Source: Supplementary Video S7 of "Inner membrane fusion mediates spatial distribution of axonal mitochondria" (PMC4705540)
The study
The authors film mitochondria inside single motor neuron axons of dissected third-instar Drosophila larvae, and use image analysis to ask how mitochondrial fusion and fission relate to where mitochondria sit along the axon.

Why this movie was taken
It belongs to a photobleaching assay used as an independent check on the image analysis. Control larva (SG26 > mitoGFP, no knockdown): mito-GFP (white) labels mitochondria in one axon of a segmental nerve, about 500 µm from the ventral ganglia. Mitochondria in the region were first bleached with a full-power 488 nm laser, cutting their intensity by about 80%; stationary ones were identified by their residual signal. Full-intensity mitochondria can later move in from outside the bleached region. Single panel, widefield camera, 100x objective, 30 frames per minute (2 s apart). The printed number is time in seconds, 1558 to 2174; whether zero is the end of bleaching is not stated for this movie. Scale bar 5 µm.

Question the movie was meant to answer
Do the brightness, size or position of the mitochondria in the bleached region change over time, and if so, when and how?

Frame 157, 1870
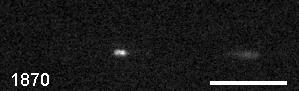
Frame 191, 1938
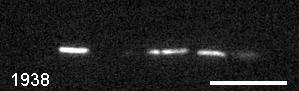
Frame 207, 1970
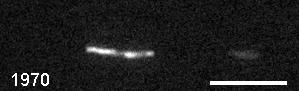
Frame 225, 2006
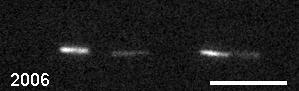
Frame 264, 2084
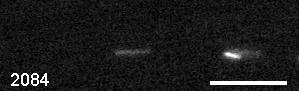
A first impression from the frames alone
Probable fusion: the bleached trace recovers GFP in one 2 s step as the compact bright mitochondrion disappears. The trace was barely above noise for about 390 s. By the notes it brightens two- to threefold along its exposed length between 1948 and 1950 s, just as the touching compact mitochondrion is lost. The gain persists to 2174 s without a partner, and total signal is about 80% of the two beforehand. Matrix sharing after fusion of both membranes predicts loss, gain and persistence together. It is the only contact in the movie followed by lasting recovery. The speed, with no visible gradient after 2 s, suggests a wide, fully open connection. A 1.9 µm traveller arriving at the same moment is the main confounder.

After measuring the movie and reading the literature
Bleached mitochondrion refills by fusing with bright one
A dim, bleached mitochondrion in a fly nerve fibre abruptly becomes several times brighter just as a small bright one touching its end vanishes; this is the fusion event the authors made the movie to show.

Axonal mitochondria can swap contents by fusing. Here one stationary mitochondrion had been bleached almost to background, so GFP delivered by an unbleached partner should show as a sudden, lasting gain.

What is untested comes first. There is no membrane marker and no knockdown in this assay, and this is one event. Fusion is therefore inferred from signal.

What is seen fits it well. A small bright mitochondrion sits at the right end of the bleached trace until 1948 s; at 1950 s it is gone and the trace is visible along its length. The trace goes from about 2,000 to about 10,400 units while the compact body's roughly 10,200 disappears, so about 83% is accounted for. The far-end step is 2,196 against a 2 s scatter of 484. The approaching traveller did not carry off the whole compact signal, and the resident shows no rise, excluding a focus jump.

Several measurements are less tidy. Total signal rises about 10% at the event, with saturated pixels involved. The trace then sags 22%, the resident 12%, and both brighten later, probably with focus. The middle of the trace had already about doubled by 1758 s before staying flat. A minor exchange with the traveller cannot be excluded. No earlier passage (0 of 5) gave a gain of this size.

Two details of the first reading are corrected. Filling takes 4-6 s, not one step. And absence of a gradient does not show a wide opening, as matrix GFP spreads within 2 s in any case (PMC3981180).

The other bleaching movie, Video S6 (1 of 1), shows the same kind of transfer, over about 10 s and followed by separation.

None of this is new. Video S7 was published as the example of this very fusion. Fig. S6B marks both partners, including at 1946 s, and the fused body, and reports 70% recovery. The text calls such recoveries abrupt and due to fusion, and Fig. S5 marks the steps. Comparable fusion with equilibration is described in rat axons (PMC10175236).

One curiosity remains: the compact body lay at the other end of the trace for about 160 s without transfer, then fused about 12 s after being moved to the opposite end. It is a single case in projection, so a lead at most, and Fig. 7 of the paper already proposes a switchable fusion signal.

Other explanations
1. The traveller absorbs the compact body and the trace gain is blur or overlap: 3%. Against: strong gain at columns 121-129, about 28 pixels from the traveller, and lasting after it leaves; a full carry-off predicts about 36,800 in the traveller, observed 29,600-32,000 with overlap. For: simultaneous arrival, and the traveller window does rise 3,000-6,000. 
2. Three-body event, in which the traveller also exchanges some matrix transiently: about 10% as an addition. For: the rise in the traveller window and the later 22% sag of the trace; against: no loss from the traveller, and the overlap explains part of the rise. Not testable after 1970 s, as it overlaps another mitochondrion. 
3. Focus change: under 2% for the step (resident flat), likely for the slow changes after 2050 s. 
4. Gradual cytosolic GFP uptake: about 1% for the step; it could contribute to the small rise before 1758 s, but the trace was then flat to 1916 s.

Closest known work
Nearest: PMC4705540 (opened; figures): same movie, same two mitochondria, same interpretation. All that is left as new is the frame-by-frame budget and time course. 
PMC10175236 (opened): an anterograde mitochondrion fuses with a stationary axonal one in rat hippocampal neurons, redox ratio equilibrates, then they divide; same kind, different species and reporter. 
PMC3359327 (opened): fusion and fission patterns including kiss-and-run in HeLa and MEF cells; not axons. 
PMC3981180 (opened): matrix paGFP spread maximal by 2 s; juxtaposed mitochondria can couple without matrix exchange; bears on speed and on contact without transfer. 
PMC8216566 (search result only): model of exchange between motile and stationary axonal mitochondria.

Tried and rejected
Blur or spill from the traveller (gain far from it and lasting); focus (resident flat at the step); repeated frames (none); frame noise (far-end step 2,196 against SD 484); slow uptake as cause of the step; wide-pore inference from speed. A small spot touching the trace at 2156-2166 s looked like a second fusion but leaves to the left in frames 306-307. A narrow-row integration under-counted bodies and was replaced by a check. Traveller mass after 1970 s could not be assigned. The strong claim that the trace was flat throughout beforehand was dropped after a check.

